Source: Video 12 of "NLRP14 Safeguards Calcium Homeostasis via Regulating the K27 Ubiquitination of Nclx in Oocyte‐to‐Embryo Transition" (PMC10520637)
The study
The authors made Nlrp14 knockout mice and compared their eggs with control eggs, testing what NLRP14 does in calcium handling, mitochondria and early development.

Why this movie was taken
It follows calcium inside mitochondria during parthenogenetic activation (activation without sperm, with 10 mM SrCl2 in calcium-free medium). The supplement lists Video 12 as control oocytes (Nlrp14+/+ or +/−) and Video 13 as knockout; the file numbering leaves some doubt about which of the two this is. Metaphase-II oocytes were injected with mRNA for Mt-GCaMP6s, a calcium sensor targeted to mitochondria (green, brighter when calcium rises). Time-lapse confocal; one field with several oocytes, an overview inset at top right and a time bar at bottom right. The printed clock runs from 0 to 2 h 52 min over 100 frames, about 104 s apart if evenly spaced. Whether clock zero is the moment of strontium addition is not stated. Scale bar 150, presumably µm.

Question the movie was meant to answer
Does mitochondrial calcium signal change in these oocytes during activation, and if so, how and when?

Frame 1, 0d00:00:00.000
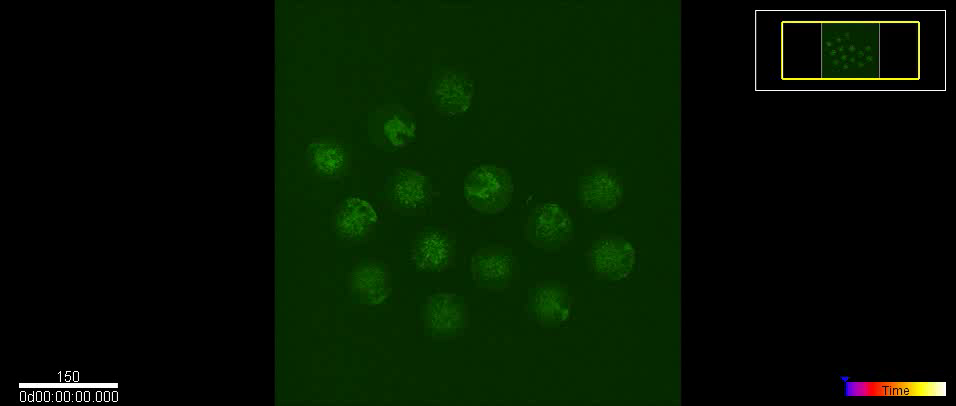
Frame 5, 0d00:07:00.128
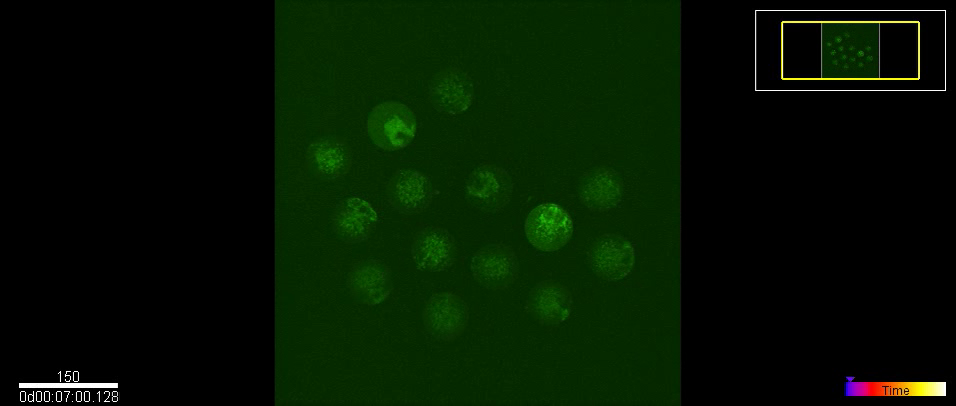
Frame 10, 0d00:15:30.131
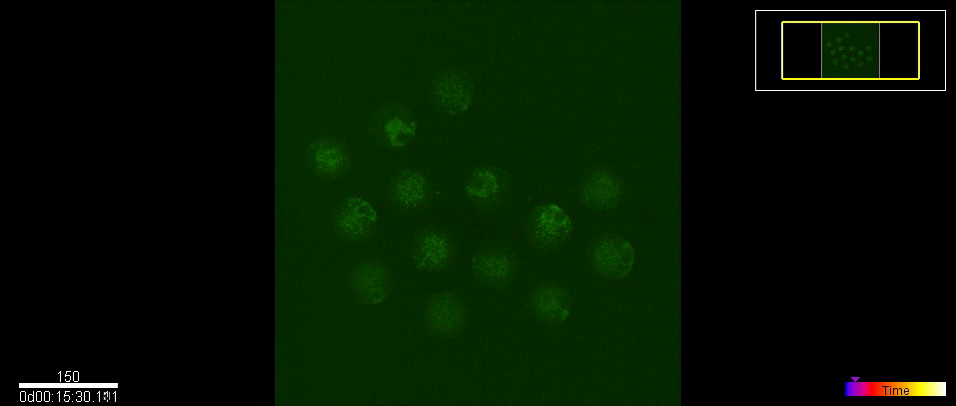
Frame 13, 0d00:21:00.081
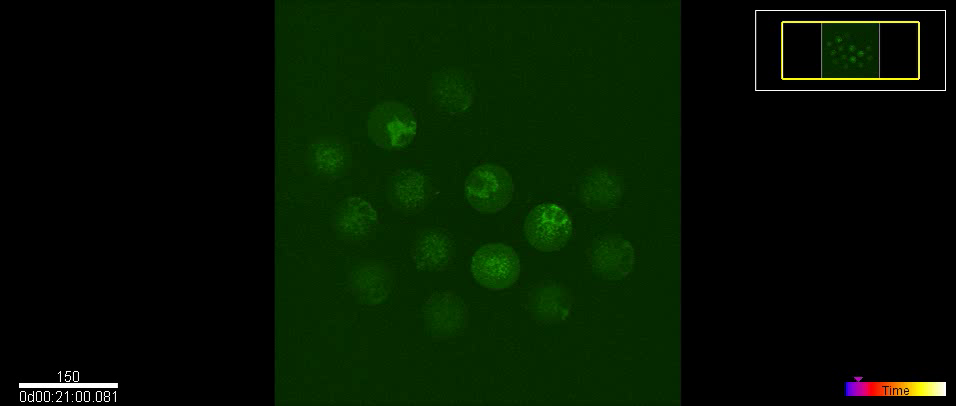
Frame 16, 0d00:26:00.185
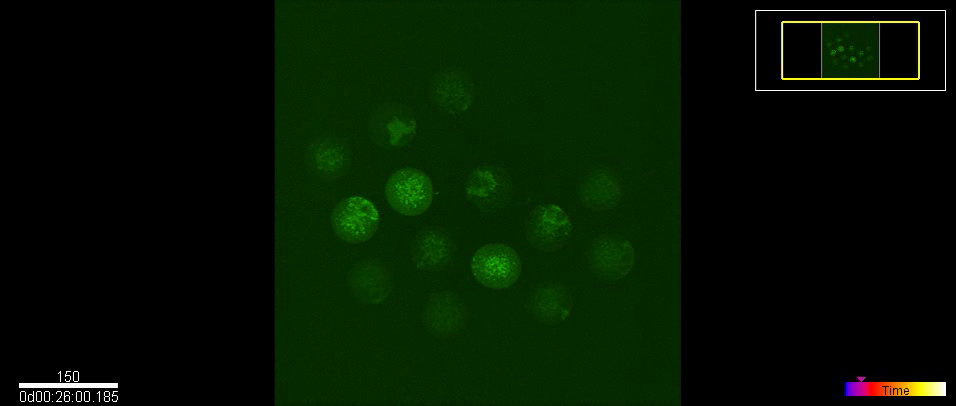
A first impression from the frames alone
The two eggs with clumped mitochondria respond among the first three and fall silent well before the end. Seen: the upper central egg is already lit at clock zero and the clumped egg fires by about 7 min. Only the right-hand egg, whose mitochondria are also lopsided, starts as early. Their early pulses last minutes, unlike the 12-26 min first responses of several eggs with evenly spread mitochondria. No later pulse was noted after about 83.5 min in the upper central egg or after about 113 min in the clumped egg, while several other eggs refire near 150 min. If response order were random, two named eggs would both fall in the first three of 14 about 3% of the time, but I chose this comparison after seeing the data. Inference: cytoplasm emptied of mitochondria may buffer less calcium and reach the release threshold sooner, or may run short of local ATP for refilling. Alternatively, poorer or aged eggs both clump and activate easily. An earlier pulse before recording could also make a later one look short.

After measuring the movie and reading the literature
Two eggs with clumped mitochondria pulse early
In one movie of 14 strontium-treated mouse eggs, the two whose mitochondria were gathered into a clump were among the first three to show a calcium pulse, but a short first pulse and later silence also occur in eggs with spread mitochondria, and two eggs cannot show that clumping is the cause.

What cannot be tested here comes first: no other movie opened has eggs clumped like these, egg age and nuclear state are not visible, and the comparison was chosen after looking. The closest available check, the movie labelled knockout, gives no support.

Fourteen eggs were followed for 172 min with a calcium sensor aimed at mitochondria. In two, the mitochondria form a clump and leave about half the egg dark: 0.58 and 0.48 of the area against 0.14-0.35 in the other twelve.

The early response is real for 2 of 2 clumped eggs. The upper central egg is already in a pulse at frame 1 and the clumped egg fires at 7 min. Only the right-hand egg, lopsided rather than clumped, is as early, at about 5 min; the other eleven wait until 21-54 min. The first reader missed that these three pulse repeatedly, five times each by 75 min against one to three. Much of that lead is the earlier start: in the hour after its own first pulse, each has five, but two other eggs have four.

The rest of the claim fails as a distinguishing trait. The clumped eggs do fall quiet after 83 and 113 min, for over twice their last interval, yet four spread eggs also stop by 108 min, and the right-hand egg refired after a 66 min gap. Three spread eggs have first pulses as short, and the upper central egg's first pulse is cut by the start of recording.

The link with clumping rests on two eggs. Dark area correlates with onset (rho -0.62, p=0.019, uncorrected), but not once those two are removed (rho -0.44, p=0.16), and other clumping measures with fitted outlines miss significance. Pulses appear in mitochondria-poor areas too, so no local effect is seen.

The cause is untested. A shared state, such as ageing, stress or partial activation, is my best guess at about 40%. Published ageing data link aggregated mitochondria and more frequent oscillations in mouse eggs, but with sperm and group averages, and do not report earlier onset (PMC6694115). Chance (about 30%) and pulses begun before clock zero (about 20%) are serious rivals.

The source paper plots only two example control traces from this experiment and says nothing of clumping or order. Its plotted control steps go down while the eggs here pulse up, and eggs pulse in the file labelled knockout, so file identity is uncertain. This is a small, unreplicated case of a known link.

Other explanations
1) Chance and post hoc choice (about 30%). For: two named eggs among the first three is p=0.033 uncorrected; nothing is significant without the two clumped eggs; Video 13 gives no support. Against: onset gap is wide (7 to 21 min).
2) Left-censoring: these eggs began before clock zero, so they look ahead of the others (about 20%). For: upper central is decaying at frame 1; clock zero relative to strontium is unstated; much of their excess in pulse count goes when aligned to first pulse. Against: clumped and right-hand eggs are flat before their first recorded pulse, with no decaying tail.
3) Clumping directly alters release, through calcium uptake or ATP (about 10%). For: cytochalasin D, which aggregates ER and mitochondria, raised frequency and duration in fertilised eggs. Against: it acts on actin and ER too; it lengthened oscillations, opposite to early silence; rises occur in mitochondria-poor as well as mitochondria-rich areas, and two early eggs in Video 13 have even mitochondria.
4) Display, focus or bleaching artefact: excluded as cause of the pulses, which are single-egg and asynchronous. Unequal sensor brightness: no relation to onset.

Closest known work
Nearest: PMC6694115 (opened). Ageing aggregates mitochondria and ER (25 h); 9 h in vivo shortens the mean interval from 23.4 to 16.8 min and total duration from 158 to 88 min; cytochalasin D aggregates organelles and raises frequency and duration. Same: aggregation alongside frequent oscillations. Differs: sperm, group averages, no early onset reported. Left as new: only that, within one strontium-treated group, the 2 clumped eggs were among the first 3 to fire.
PMC7652752 (opened): same probe and strontium; mitochondrial and cytosolic patterns synchronous; nothing on clumped eggs in passages read.
PMC9619047 (opened): Miro1 loss aggregates mitochondria; no oscillation data in passages read.
PMC7846092 (opened): ATP and strontium sensitivity; aged mouse eggs often fail to recover from first transients.
PMC9648687 (not opened, abstract): cytochalasin B aggregates mitochondria.

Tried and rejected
Silence as a trait of clumped eggs: rejected, four spread eggs stop as early or earlier. Short first pulse: rejected, three spread eggs match. High pulse count as a separate trait: weakened, since aligned to onset the gap is 5 against 4 for two other eggs. Eccentricity: rho -0.64, p=0.014 with hand-placed centres, not significant with fitted outlines. Replication in Video 13: no. Brightness as confounder: no. Local response near the clump: rises appear in both rich and poor areas, in clumped and spread eggs alike; out-of-focus light or sensor outside mitochondria could contribute.

